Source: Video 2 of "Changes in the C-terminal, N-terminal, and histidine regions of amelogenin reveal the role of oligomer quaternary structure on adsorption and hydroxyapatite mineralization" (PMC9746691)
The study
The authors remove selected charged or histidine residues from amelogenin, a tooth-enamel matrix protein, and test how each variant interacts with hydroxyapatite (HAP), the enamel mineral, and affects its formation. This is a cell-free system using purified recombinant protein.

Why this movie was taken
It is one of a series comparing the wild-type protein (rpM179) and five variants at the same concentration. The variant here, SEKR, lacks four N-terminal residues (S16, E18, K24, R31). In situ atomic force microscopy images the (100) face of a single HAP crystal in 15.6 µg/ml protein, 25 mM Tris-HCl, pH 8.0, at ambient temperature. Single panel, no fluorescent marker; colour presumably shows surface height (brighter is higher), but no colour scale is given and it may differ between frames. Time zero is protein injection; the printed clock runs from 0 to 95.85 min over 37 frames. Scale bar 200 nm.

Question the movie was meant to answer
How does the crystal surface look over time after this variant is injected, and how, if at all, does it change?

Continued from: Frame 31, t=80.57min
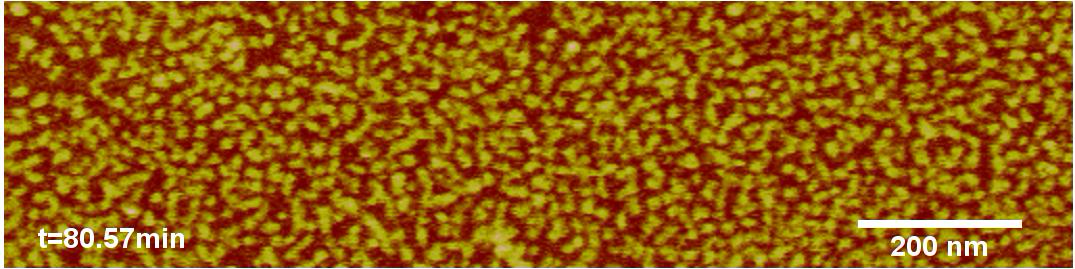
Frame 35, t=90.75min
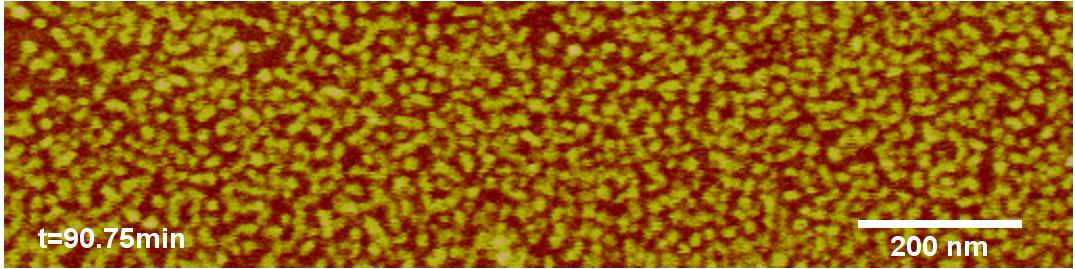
SEKR stays near its adsorption plateau, and its oligomers make both short-lived and longer-lasting arrangements on the apatite. On the side of the field away from the sparse region, a ring of linked oligomers about 40 nm across, measured crest to crest, encloses mostly bare mineral. It was looser at 80.57 min, closes more fully by 83.03 min and is still there at 90.75 min, with small deposits sometimes visible inside. This was probably a chance chain of neighbouring oligomers around a gap, since no comparable set of rings is repeated over the face, but it shows that lateral contacts can hold for at least 8 min.

Smaller loops are less stable. One beside a tall, long-lasting deposit nearly closes and loosens more than once, and is best closed at 88.28 min, as individual oligomers touch and separate. Subunits probably shift or exchange while most oligomers keep their places, about 87% between successive scans, though tip contact may contribute. Bare mineral persists between particles, with no clear net gain in coverage, no second layer and no evident loss of mineral.

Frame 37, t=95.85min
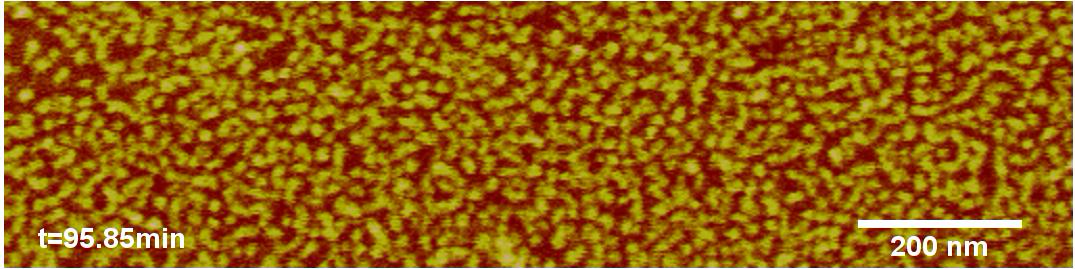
SEKR ends the movie as a single, crowded layer of small oligomers anchored to the apatite, trading contacts without clear net gain. In the sparse region, drift is only a few nanometres and nearly every particle keeps its neighbours. Two separate oligomers there draw close by 93.32 min and form one elongated body by 95.85 min, while a nearby elongated particle grows a tail and bends into an arc. A round oligomer shrinks as a faint companion appears beside it at 93.32 min, probably a shed or shifted subunit, although tip contact could do the same. The isolated small particle dims, then broadens, again fluctuating without leaving.

Over 96 min, then, binding was fast at first but not complete within minutes: coverage was about 19% at 9.80 min, reached half its final value near 12 min, and climbed slowly to about 43% by 51 min before levelling near 45–47%. Remodelling ran alongside this filling. Roughly three quarters of the sites occupied at 4.73 min are still occupied, about twice the chance level. Removing these four residues therefore prevents neither adsorption nor stable attachment. Bare mineral remains, with no second layer or detectable dissolution; whether binding is weaker or stronger than wild type requires the companion movies.

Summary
SEKR binds the apatite (100) face as small oligomers that mostly stay anchored while the layer between them fills and rearranges. At injection the face is mostly smooth, with lacy residues, one main pit and a much smaller one. Scattered particles appear by 1.98 min and a dense population by 4.73 min. On the same mineral, coverage rises from about 11% at 4.73 min to 19% at 9.80 min, 29% at 21.12 min, 38% at 40.77 min and 43% at 51.47 min, then levels near 45–47%. Typical particle height on the display stays nearly constant from about 12 min, so a changing height scale does not explain this rise. Gains between neighbouring frames are small but accumulate: through the first half hour, particles appear on bare mineral several times more often than they vanish. Meanwhile many contacts break and re-form, yet about three quarters of the sites occupied at 4.73 min are still occupied at the end, twice the chance level. By then, separate particles have largely given way to short, winding chains with narrow bare gaps. No second layer is evident, and the pit narrows or is obscured rather than widening.

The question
After SEKR injection, the smooth crystal face becomes covered by a dense, single layer of small protein particles, quickly at first, then more slowly until about 50 min, with little change after about an hour. The movie answers this clearly for appearance and timing: 0 min shows the starting surface, 4.73–12.15 min the rapid phase, in which coverage reaches half its final value, and 21.12, 40.77, 54.13 and 95.85 min the gradual crowding and linking. Loss of S16, E18, K24 and R31 thus does not prevent adsorption or stable attachment. The answer is only partial for the mineral, since protein hides much of it; no dissolution or new crystal growth is detectable. The movie alone cannot show how the deletion changes binding. In the companion wild-type movie at the same concentration, particles accumulate more slowly and reach about 1,200 per µm² by 75 min, against about 2,400 per µm² here at the end. That suggests denser binding by SEKR, but it rests on one crystal each and on display scales that may differ.

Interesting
1. The sparsest patch overlies the broad, lacy residue seen at 0 min: about 4% of it is covered at 4.73 min against 12% elsewhere, and 30% against 41% at the end. A compact residue nearer the middle is not depleted, so residues differ. The broad one, or altered mineral beneath it, may resist binding. Confidence is moderate to high for the overlap, low for the cause. Compare cleaned and uncleaned crystals, with chemical mapping before injection.

2. Oligomers link into winding chains. Small contacts often open within one or two frames, but one ring about 40 nm across, loosely outlined from about 51 min, is well closed from 83 min to the end. Contacts between proteins may often be weaker than their hold on mineral, with some lasting longer. Confidence is moderate, because tip drag could mimic exchange. Vary scan force, leave unscanned areas for comparison, and vary salt to test charge effects.

3. The layer spreads sideways without visibly stacking, so bound SEKR may offer little attachment for further protein. Confidence is moderate to high that no stable second layer forms here, but low on the cause. In the companion movie at 125 µg/ml, a dense layer forms within the first few minutes, so supply limits the rate at 15.6 µg/ml. Its particle density ends about as high as here, which suggests that crowding or available sites set the final value. Test this with quantitative height profiles, and rinse with protein-free buffer to measure reversibility.

